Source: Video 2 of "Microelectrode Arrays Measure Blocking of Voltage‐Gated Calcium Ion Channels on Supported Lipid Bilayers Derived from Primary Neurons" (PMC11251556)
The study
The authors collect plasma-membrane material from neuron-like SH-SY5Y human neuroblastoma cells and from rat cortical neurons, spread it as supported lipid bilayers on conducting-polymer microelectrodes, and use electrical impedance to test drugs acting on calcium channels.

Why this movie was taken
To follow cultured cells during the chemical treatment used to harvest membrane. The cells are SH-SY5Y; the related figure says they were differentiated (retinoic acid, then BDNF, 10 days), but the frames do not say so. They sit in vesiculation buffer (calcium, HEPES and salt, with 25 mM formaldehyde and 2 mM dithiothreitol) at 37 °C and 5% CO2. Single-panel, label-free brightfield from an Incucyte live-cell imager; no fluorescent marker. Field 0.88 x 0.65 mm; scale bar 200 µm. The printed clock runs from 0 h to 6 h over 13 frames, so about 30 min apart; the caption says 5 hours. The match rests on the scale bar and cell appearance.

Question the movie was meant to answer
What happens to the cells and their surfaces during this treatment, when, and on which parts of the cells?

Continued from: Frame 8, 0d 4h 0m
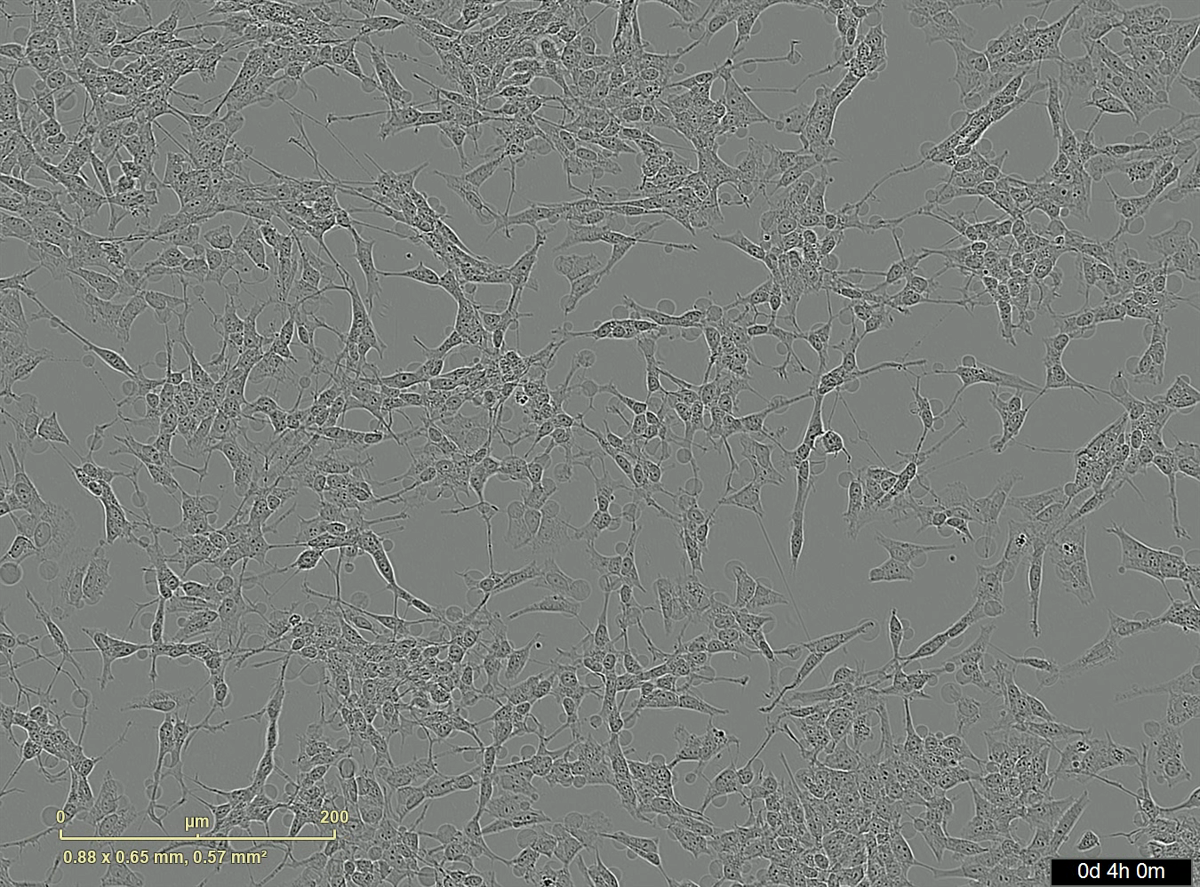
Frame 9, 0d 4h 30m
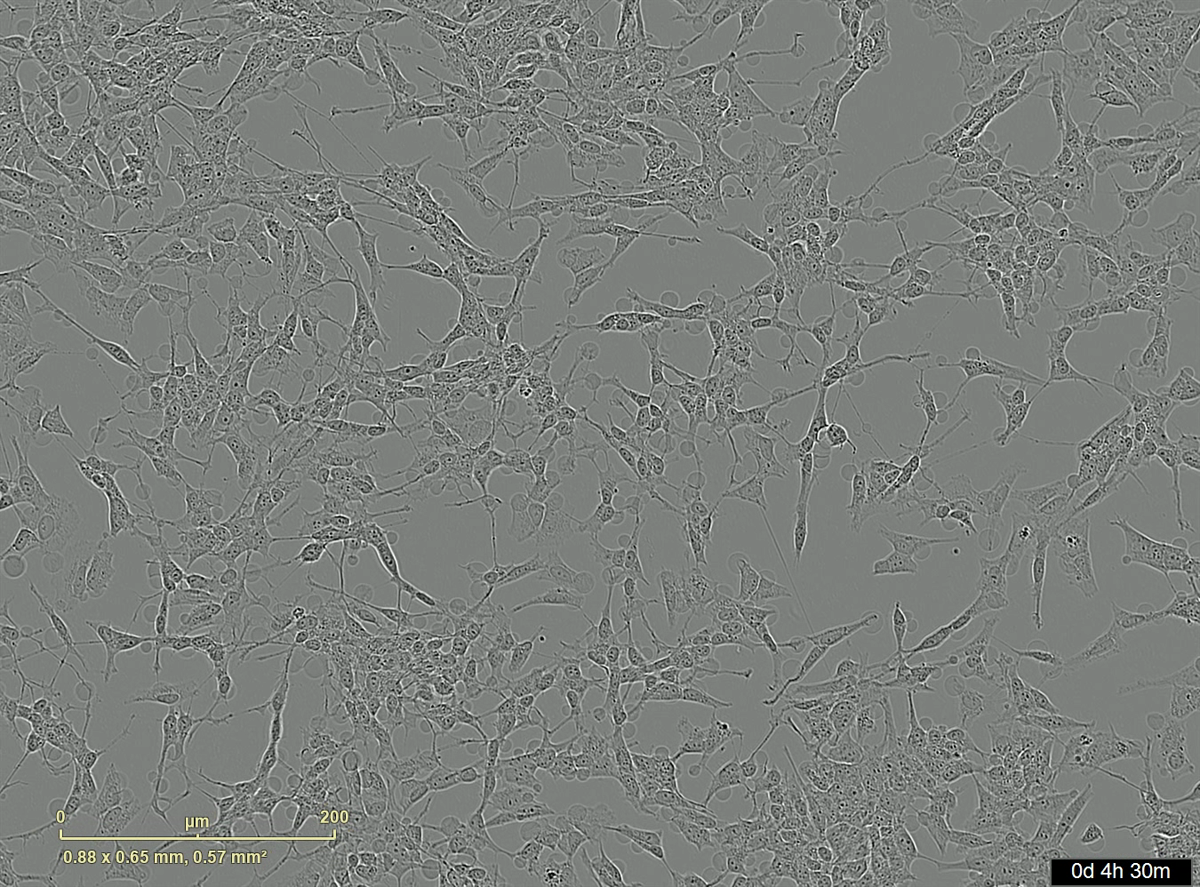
The cells have nearly reached a blebbed plateau. Balloons beside cell bodies, along neurites and at process tips mostly keep their parents and size, and fewer than half widened measurably. Blebbing has not ended completely, because at least four new buds or round outlines have appeared at scattered sites, so a few patches of membrane are still yielding. The small dark sphere at a process tip has shrunk further, to about 6 µm.

Leakiness is one possible reason for the stall: if solutes cross the membrane, the osmotic difference driving inflation would fade. In other human cells, however, only about 10–20% of vesicles made this way admitted 3 or 10 kDa dextran (PMC10934252), so leaks to large molecules would explain only a minority. In that work vesicle yield also stopped rising after about 4 h, and fresh reagent did not restart it; the authors suggest gradual fixation. The timing here fits, but nothing in the movie tests the cause.

Nuclei, fine tips and most bridging neurites still match, so the probably crosslinked scaffold holds. Extra incubation now adds little visible bleb membrane, though necks could still be weakening or sealing below this resolution.

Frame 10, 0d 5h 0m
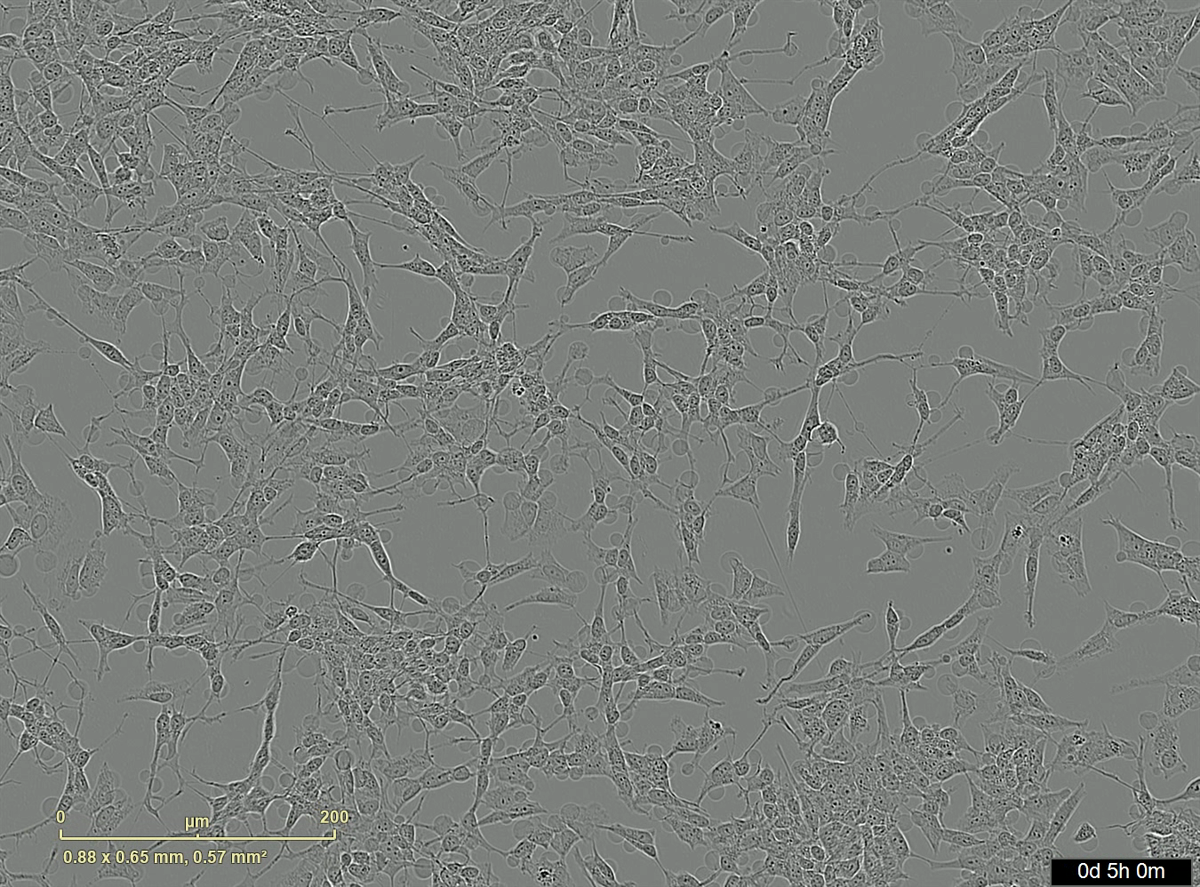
The cells stay in the blebbed plateau. Most balloons beside cell bodies, at neurite tips and along cluster margins match their earlier positions and sizes, and a few of the latest buds grow a little. One small sphere at a process tip keeps shrinking and darkening, unlike its neighbours, so its contents are probably becoming more concentrated as it loses water. Bodies, nuclei and most neurites match, so the crosslinked scaffold still holds. Most visible bleb membrane was therefore in place before this point, the five-hour duration given in the caption.

Not everything is locked in place. A very thin beaded thread crossing cell-free space has slid sideways along the processes that anchor it, by about 5–7 µm in this half hour. The same thread was smooth and steeper at the start, so the beading and the sliding both developed during treatment. It may be a fine neurite, a retraction fibre or a membrane tether. Beading fits a tube whose tension has risen or whose internal support has weakened, and sliding suggests that its ends are held by fluid membrane rather than by fixed adhesions. Such threads could also help hold balloons in place.

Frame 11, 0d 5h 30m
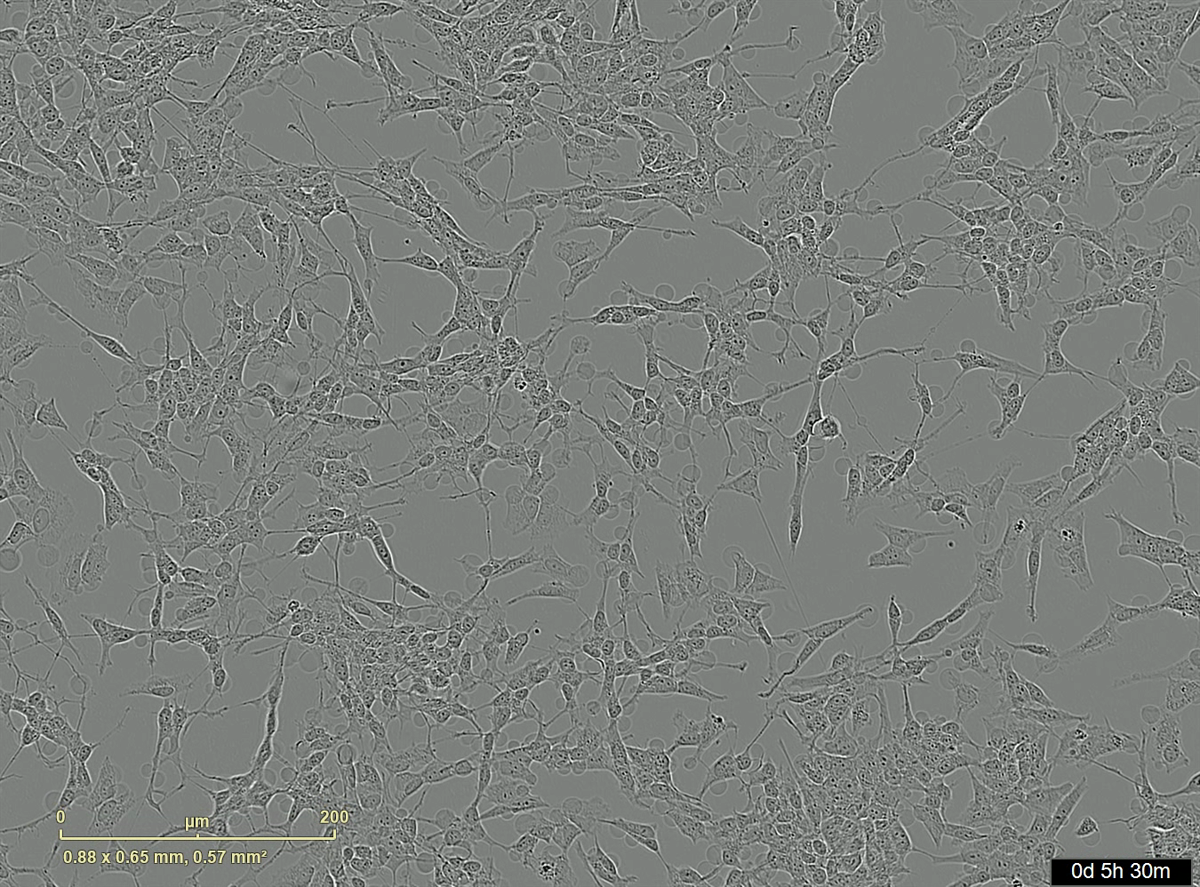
The cells stay in the blebbed plateau past the five-hour mark. Most balloons along cluster margins, against spindle-shaped cells and at process tips keep the same parents and nearly the same sizes, including the speckled sphere at the end of a thin process. The small dark sphere at another process tip is the exception: it has shrunk to about 5 µm without bursting. A bleb driven by a live cortex would need continued myosin activity and would normally retract within minutes, so the general stasis fits a passive end state: pressure and membrane supply have run down, or crosslinking has locked them. The single slow shrinkage probably reflects loss of water or membrane rather than active retraction.

One soft, blurred patch is new over the crowded cells on the left. It looks wider than any focused balloon, though defocus enlarges it, and similar blurred objects have passed over the cells before, so floating debris is more likely than a released vesicle. No nearby parent has visibly lost a balloon.

Nuclei, nucleoli and most bridging neurites match one for one, so the scaffold, probably crosslinked, still holds and the extra half hour adds little visible membrane.

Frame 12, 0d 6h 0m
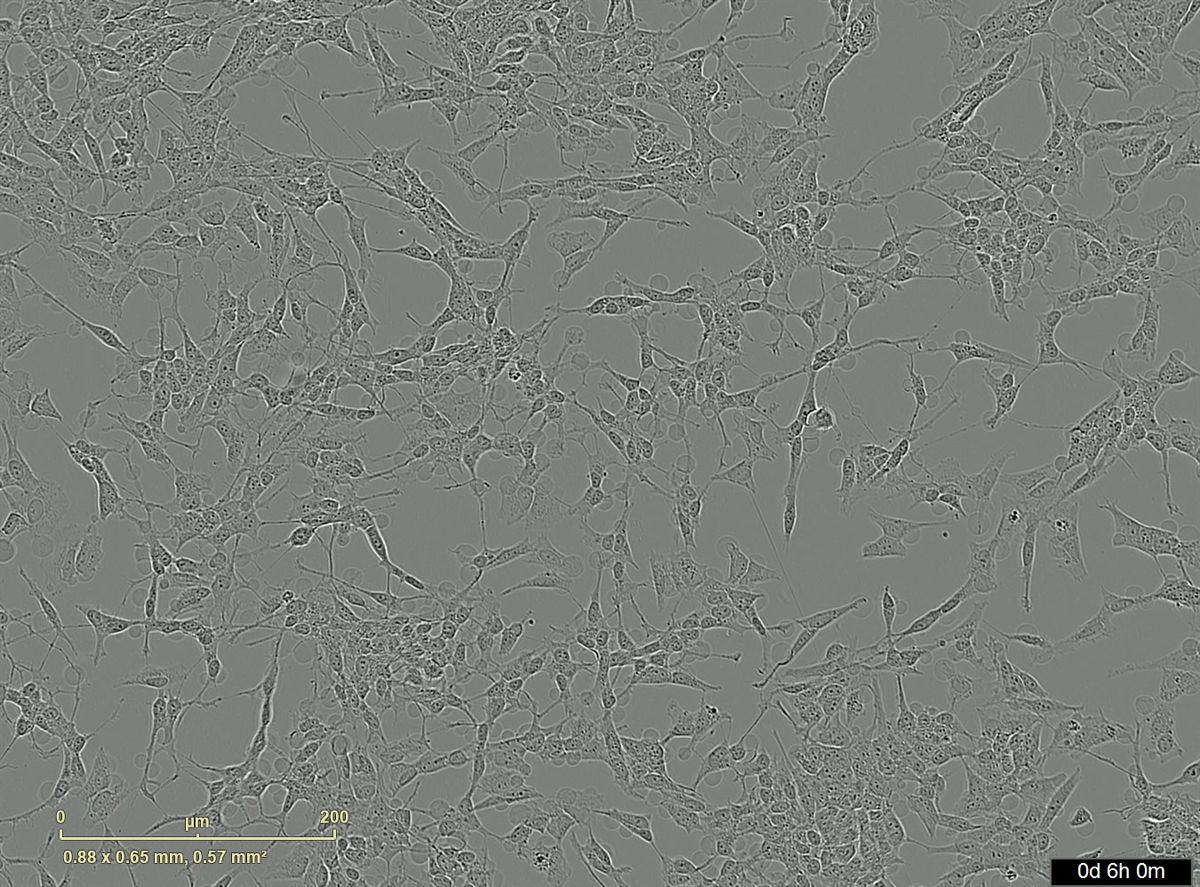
The cells end the movie close to the same blebbed plateau: most balloons keep their parents and sizes, including the speckled sphere on its thin stalk. One long-lived sphere has moved. It formed early at a junction of thin threads and now lies about 6 µm closer to a neighbouring cell's process, and its lower beaded thread is no longer visible. A thread has probably broken or slackened, so at least some balloons were held by such tethers; it is still beside the cell, so this is not clear release. The small dark tip sphere has shrunk further, to about 4 µm. The blurred patch over the crowded cells has shifted several micrometres, as expected of something floating above them, and the round outline beside it is a bleb first seen at 3 h.

Across six hours, a few cells blebbed by 30 minutes, most new sites opened between 30 minutes and 2 h 30 min, and growth slowed until sizes nearly levelled off by about 4 h. Membrane yielded on bodies and neurites alike while most of the network kept its layout, although some edges drew in and clefts opened. That supports membrane parting from a probably crosslinked scaffold rather than typical apoptosis. Whether necks have sealed remains unresolved.

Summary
SH-SY5Y cells normally hold their plasma membrane against an actin cortex, while adhesions and neurites keep them spread. Formaldehyde with dithiothreitol is known from other cells to loosen that attachment, so internal pressure inflates the freed membrane into blebs. Here no clear blebs were present at 0 h, and a few cells had them by 30 min. By 1 h balloons about 5–12 µm across lay beside many cells. Among 40 blebs traced individually, new sites opened fastest between 1 h 30 min and 2 h and few opened after 3 h. Individual blebs grew fastest in their first half hour to hour, then more slowly, and sizes nearly levelled off by about 4 h, many ending at 10–15 µm. New buds looked dark and became pale as they widened, which suggests dilution of the cytosol inside. A few blebs shrank or flattened. Most of the network kept its layout, probably because crosslinking stiffened it, but some thin edges collapsed and clefts opened between neighbours. The plateau may reflect exhausted membrane, lost pressure or crosslinking; the movie cannot separate these. In other human cells, vesicle yield also stopped rising after about 4 h and fresh reagent did not restart it (PMC10934252).

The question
The movie answers this partly. It is clear on the visible response and its timing: a few cells bleb by 30 min, many by 1 h, new sites keep opening to about 3 h, and the blebs are close to a plateau from about 4 h to 6 h. Comparing 0 h with 30 min shows the start, 1 h 30 min with 2 h the fastest spread, and 4 h 30 min with 6 h the plateau. Blebs lie beside cell bodies, along neurites, at process tips and around clusters, although overlap hides the exact origin of many. Brightfield cannot show whether necks have sealed, which proteins the blebs carry, or whether the cells are alive. There is no matched untreated control. In frames examined from the study's own recording of SH-SY5Y cells in differentiation medium, cells moved and changed shape over 3 h and showed no comparable field of pale balloons, which supports the buffer as the cause without proving it.

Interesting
1. Some balloons, especially on flat cells and on one thin process, look speckled while most look clear. They may contain organelles, which would contaminate a plasma-membrane harvest, or have wrinkled surfaces. I am fairly sure of the speckling, unsure of its cause. Mitochondrial, ER and membrane dyes with confocal imaging would distinguish these.

2. Nuclear outlines and nucleoli become sharper cell by cell, from about 1 h onward, while some neighbours stay unchanged. That timing argues against focus alone. Cytoplasmic dilution, fixation or a change in cell height could each do it. Confidence in the staggered change is moderate, in its cause low. Quantitative phase imaging with focal stacks, comparing formaldehyde alone, dithiothreitol alone and both, would test it.

3. Most balloons stay beside the same cells for hours, so many are probably tethered or stuck. One sphere joined to beaded threads shifted about 6 µm in the last half hour as a thread disappeared, and another thread slid tens of micrometres along its supports over the movie. I am confident of the persistence and these movements, but not of how the other balloons are attached. Photobleaching a cytosolic fluorescent protein in a balloon would test for an open neck, since recovery requires continuity; gentle flow would test adhesion.

